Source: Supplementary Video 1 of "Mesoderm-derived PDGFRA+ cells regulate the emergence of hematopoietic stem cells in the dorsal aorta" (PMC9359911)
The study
The authors examine stromal cells carrying the receptor PDGFRA in the mouse aorta–gonad–mesonephros (AGM), the embryonic region around the dorsal aorta where blood stem cells first appear. They ask where these cells come from, what they can turn into and how they relate to blood formation.

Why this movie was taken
It belongs to the in vitro differentiation tests. PDGFRA+ Nestin-GFP– cells (CD31– in the matching figure) from AGMs of E11.5 Nestin-GFP transgenic mouse embryos were grown on Matrigel-coated slides or glass-bottomed dishes, then kept in cardiomyocyte differentiation medium with neuregulin for 14–21 days. It is a single greyscale transmitted-light view of living cells, with no fluorescent marker. The methods give a Nikon Ti-E microscope, ×20 phase objective and 1,000 continuous frames at 52 ms per frame; this file has 50 frames, and whether it keeps that interval is not stated. No clock, labels or scale bar are visible.

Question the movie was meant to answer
How do the cells in this culture behave over a short recording after the differentiation treatment; is there any movement, where, and with what pattern in time?

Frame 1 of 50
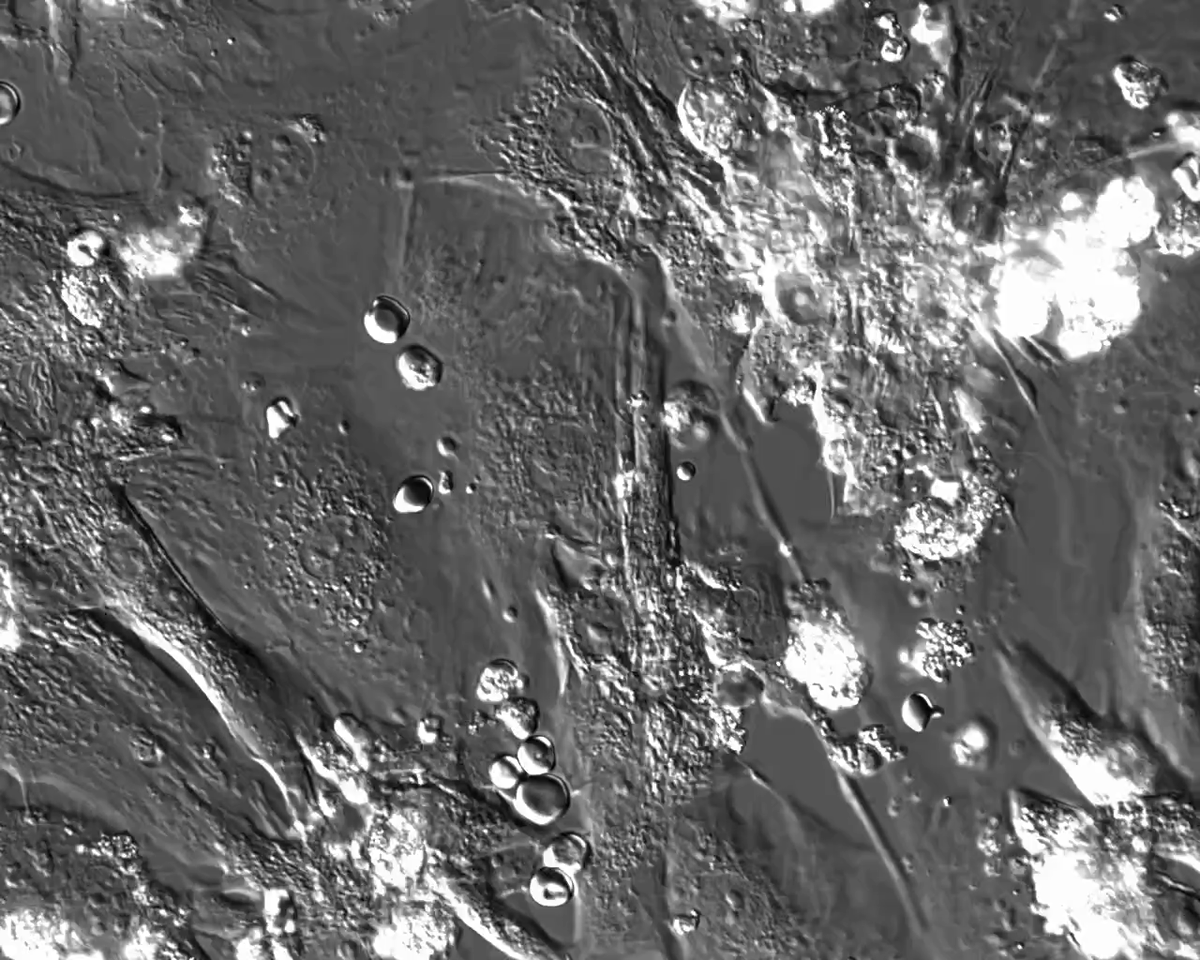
The culture is a mixed, adherent layer descended from PDGFRA+ stromal cells of the E11.5 AGM, after two to three weeks in cardiomyocyte medium with neuregulin. In heart cells, neuregulin acts through ErbB receptors to support growth and maturation. The test is whether any of these mesenchymal cells have built a working contractile machine. In immature cardiomyocytes generally, spontaneous depolarisation opens calcium channels, the sarcoplasmic reticulum releases more calcium, myosin pulls on actin in the sarcomeres, and calcium is then pumped away so that the cell relaxes. Gap junctions can spread the beat, while adhesions pass the force to matrix and passive neighbours.

At this moment most cells are broad and thinly spread, with granular cytoplasm around oval nuclei and long, taut edges or processes, as expected of well-attached stromal cells. Beside them, a thicker, granular patch of crowded cells, one with a clear round nucleus and nucleolus, borders cell-free gaps and sends out tapered, anchored extensions. Rounded, refractile bodies and clumps are probably detached or dying cells and debris. Without a marker, and with no sarcomeres clearly resolved, shape cannot identify cardiomyocytes, and one frame cannot show beating. Repeated shortening and recoil would reveal contractility, though smooth or skeletal muscle-like cells could also contract.

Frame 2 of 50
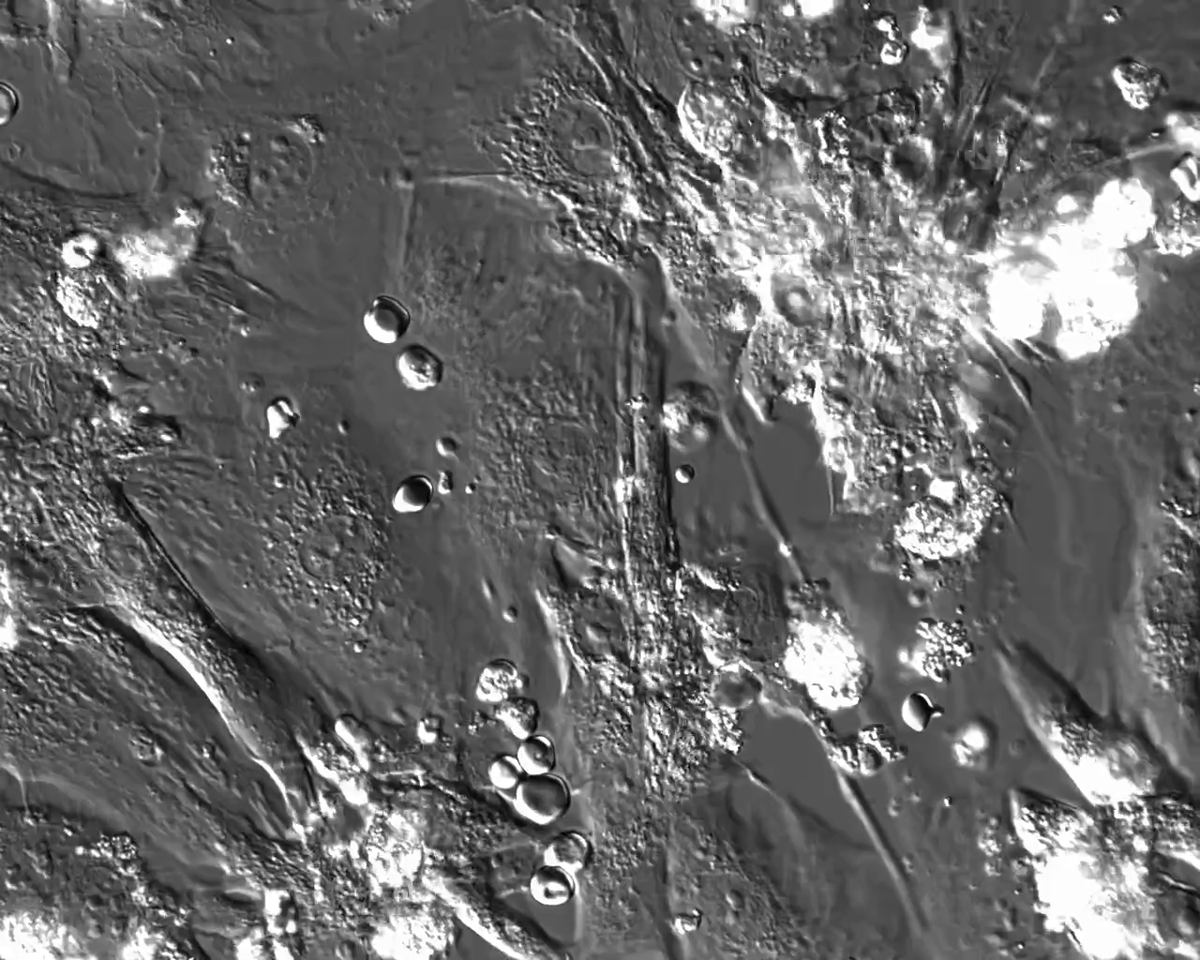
The thick, crowded patch is shortening, and two other cell groups shorten with it, so contractile cells are present at several places in the AGM-derived layer. In the patch, a rounded body near the upper edge, a nucleus or small rounded cell, moves inward, and the cells between it and the refractile clump move most. The prominent nucleus is carried about half as far as the rounded body, and the clump and tapered process are dragged the same way. The lower border creeps inward by about a quarter as much, so the cells are probably held more firmly there.

A dense cord of cells beyond the cell-free gap also contracts: its two ends approach each other along its length. Granular cells at the opposite edge of the field pull away from the patch. The broad spread cells between these groups, and the loose rounded bodies on them, barely move, so this is neither drift of the whole field nor simple towing by the patch.

The likely motor is myosin pulling on actin after a rise in calcium, perhaps with the groups coupled electrically. A slow stromal contraction also uses actomyosin, and the uncertain frame interval prevents a firm speed. Relaxation, then repetition, would support beating.

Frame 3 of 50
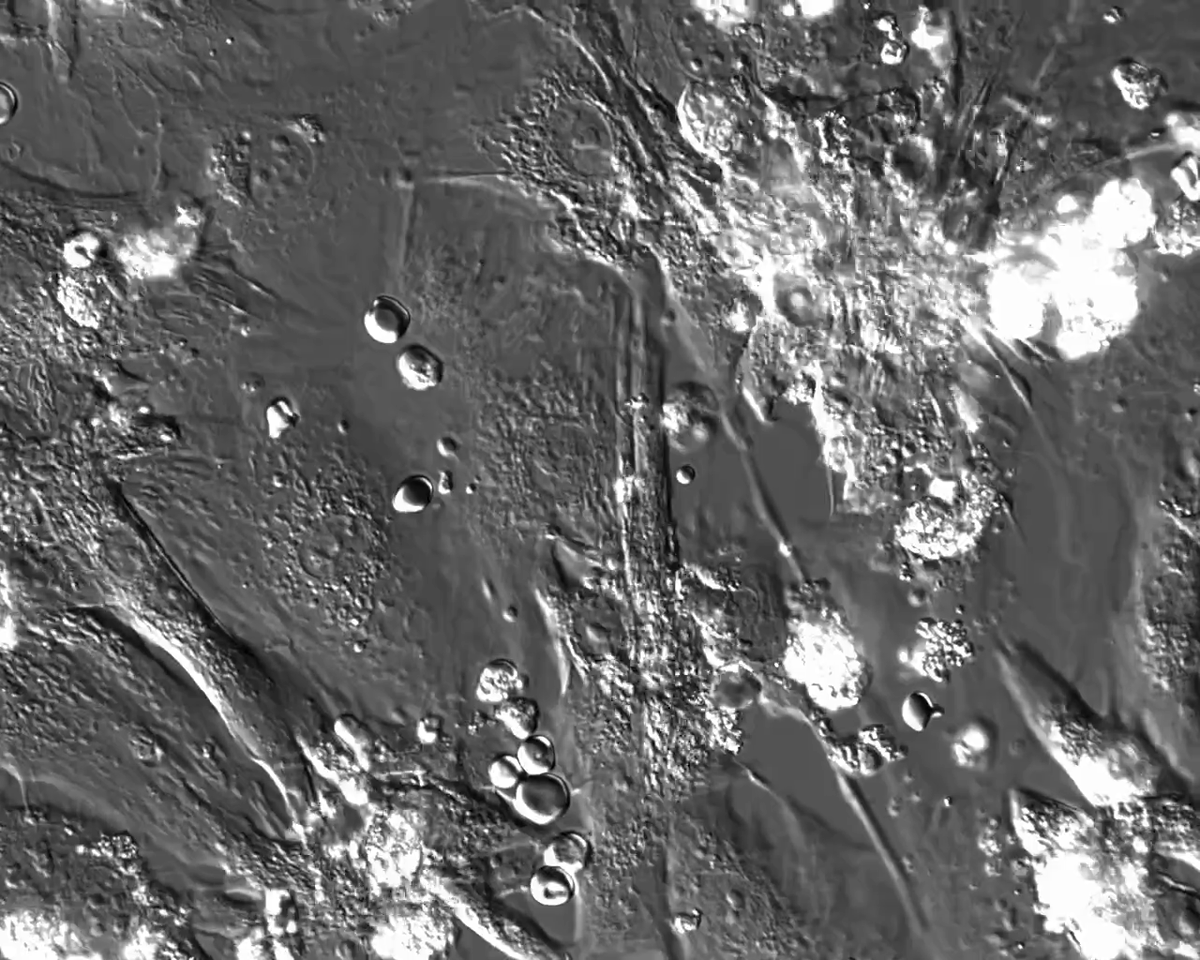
The contractile patch stays near its shortened state, though its parts are no longer quite in phase. The upper rounded body, the tapered process and the refractile clump keep the positions they were pulled to, and the lower border remains slightly drawn in. The prominent nucleus, however, has already slipped back by about a third, so relaxation has begun on that side. Granular cells at the opposite edge of the field are also starting back, while the lower end of the cord is still being drawn slightly further in.

That fits a twitch near its peak, where myosin pull is balanced by stretched adhesions and neighbouring cells, probably while calcium is still high enough to keep cross-bridges cycling. The small differences probably reflect local variation in activation time, calcium removal or stiffness. A sustained stromal contraction could also hold most of this shape, and the uncertain frame interval leaves the length of the hold unknown. Full recoil is still the missing evidence for beating. The broad spread cells between the moving groups show no clear shortening of their own.

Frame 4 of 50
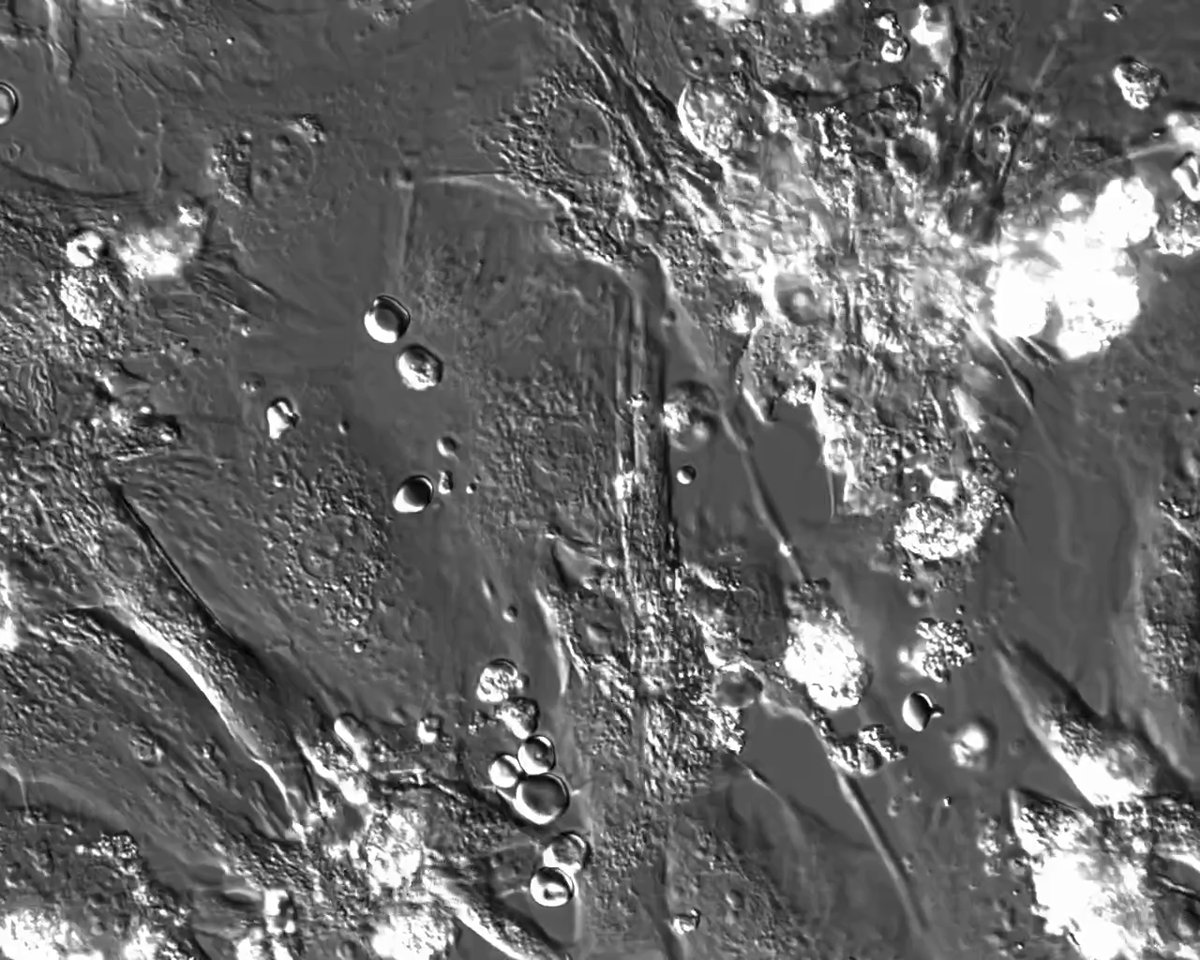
The contractile patch is relaxing, supplying the recoil missing from the earlier notes. The upper rounded body has gone back more than three quarters of the way to its starting place, and the dark strands beside it follow. The tapered process and refractile clump have recovered only about half of their displacement. The prominent nucleus and lower border also move back toward their starting positions, so the whole patch lengthens. The cord's ends separate again and the granular cells at the opposite edge of the field return, all in the same interval.

In a heart-like twitch, calcium would now be falling as it is pumped back into the sarcoplasmic reticulum and out of the cell, so fewer cross-bridges hold and strained matrix, adhesions and neighbours spring back. Passive recoil probably carries the clump. A prompt reversal after a brief hold makes a sustained stromal contraction less likely, but smooth or skeletal muscle-like cells also relax. Full return and a second, similarly timed shortening are needed to show rhythmic beating.

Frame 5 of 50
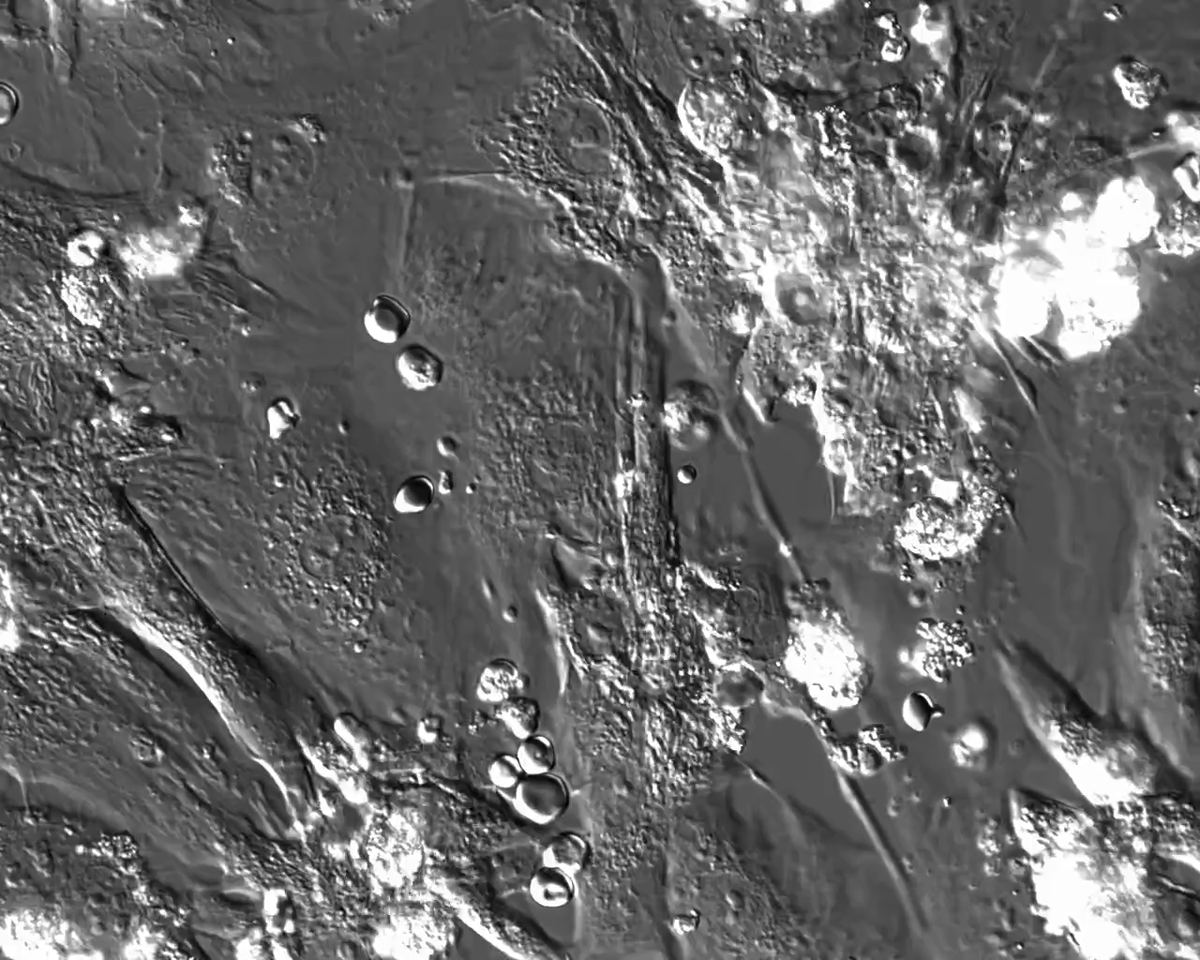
The contractile patch has completed its relaxation and is back at almost exactly its starting shape, so this was a full, elastic twitch. The upper rounded body makes the last short part of its return, while the tapered process and the refractile clump, which lagged behind, recover most of what they still had to go. The prominent nucleus and the border at the cell-free gap are also back where they began. The cord and the granular cells at the opposite edge of the field have recovered over the same interval.

Return to the original shape shows that the adhesions and matrix stored the strain and gave it back without visible slippage. The main shortening took about one interval, whereas recovery was spread over about two. In heart muscle cells, calcium removal and cross-bridge detachment often make relaxation slower than shortening; here, elastic recoil of matrix and neighbours probably contributes. This asymmetry is not specific to cardiomyocytes. No second shortening has started, so rhythm remains untested, and the broad spread cells between the moving groups show no contraction.

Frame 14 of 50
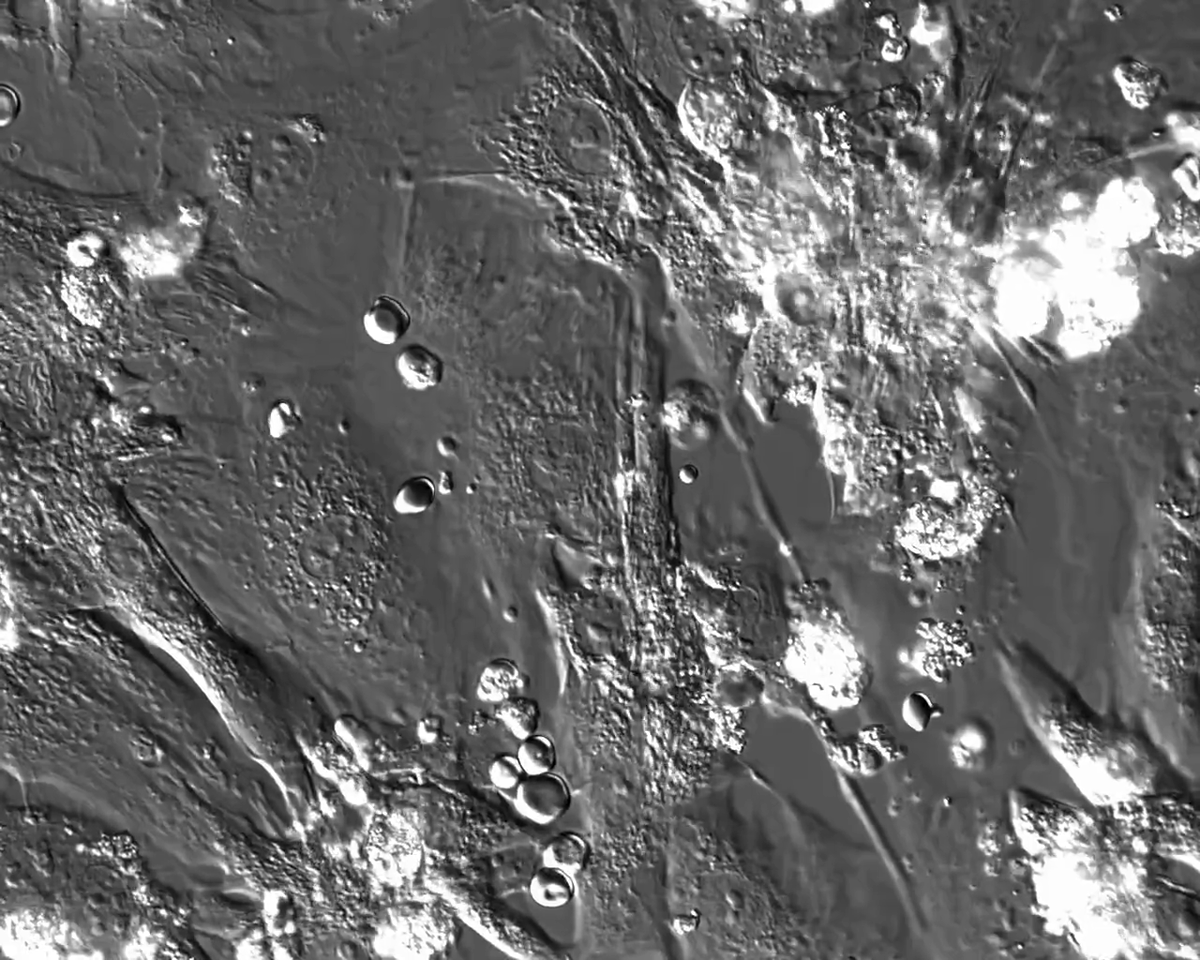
The contractile patch has twitched twice more, so the movement first seen in frame 2 is repeatable and already looks rhythmic. Shortening reappears at frames 7 and 11, five and then four frames after the preceding onset. Each time the upper rounded body moves inward within about one interval, the prominent nucleus and clump are pulled with it, and the patch then recovers over the next two to three intervals. It now lies almost exactly as in frame 5. The dense cord and the granular cells at the opposite edge of the field shorten and recover in both beats together with the patch, while the broad spread cells between them stay nearly still.

Repeated twitching without visible added stimulation suggests spontaneous calcium cycling, probably from pacemaker-like depolarisation or internal calcium release, with reuptake resetting the cells before each pull. Separate groups beating together suggest a shared trigger, probably electrical spread through connecting cells. This makes a one-off stromal contraction unlikely and favours a cardiomyocyte-like phenotype, although skeletal or smooth muscle-like cells remain possible. Beats come about every four and a half intervals, but the uncertain frame interval rules out a firm rate.

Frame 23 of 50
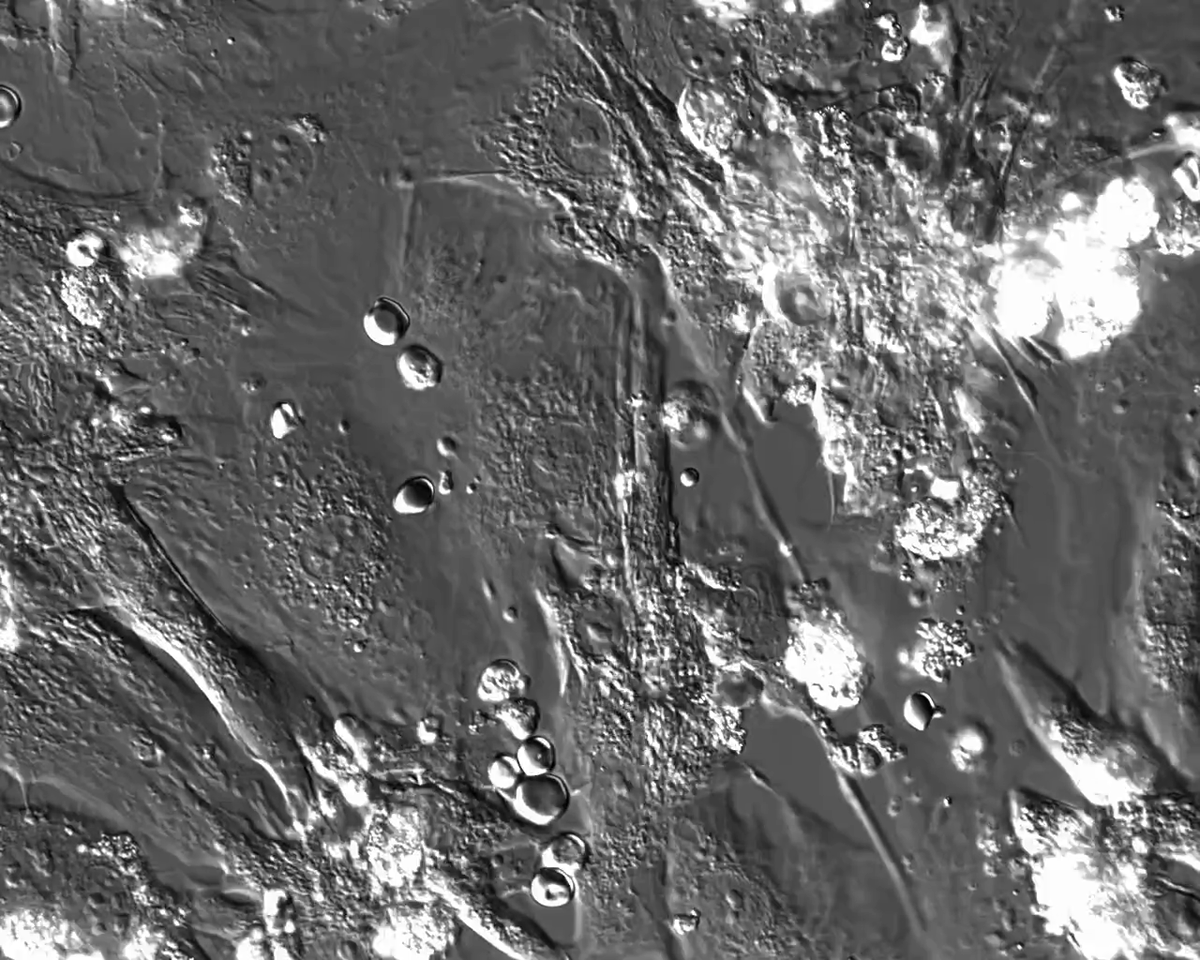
The contractile patch has twitched twice more, at frames 16 and 20, and its relaxed state has not shifted. In each beat, the upper rounded body and the strands beside it moved toward the patch centre within about one interval, as the refractile clump was drawn sideways and the prominent nucleus was carried about half as far. The return took two to three intervals and brought them back to their frame 14 positions, so the cells probably pull against the same adhesions each time.

Full recovery without lasting shortening argues against progressive stromal compaction and suggests that calcium is cleared and the elastic strain released between beats. Onsets now lie at frames 2, 7, 11, 16 and 20. The alternating gaps of five and four frames fit one steady cycle of about four and a half intervals, probably paced by spontaneous depolarisation or calcium release. The cord and the granular cells at the opposite edge keep step with the patch. In chains of cultured cardiomyocytes, a fibroblast between two muscle cells can relay the signal with a delay of milliseconds (PMC3123623), so stromal cells could link these groups, but that is not shown here. Without markers, cardiomyocyte identity remains an inference.

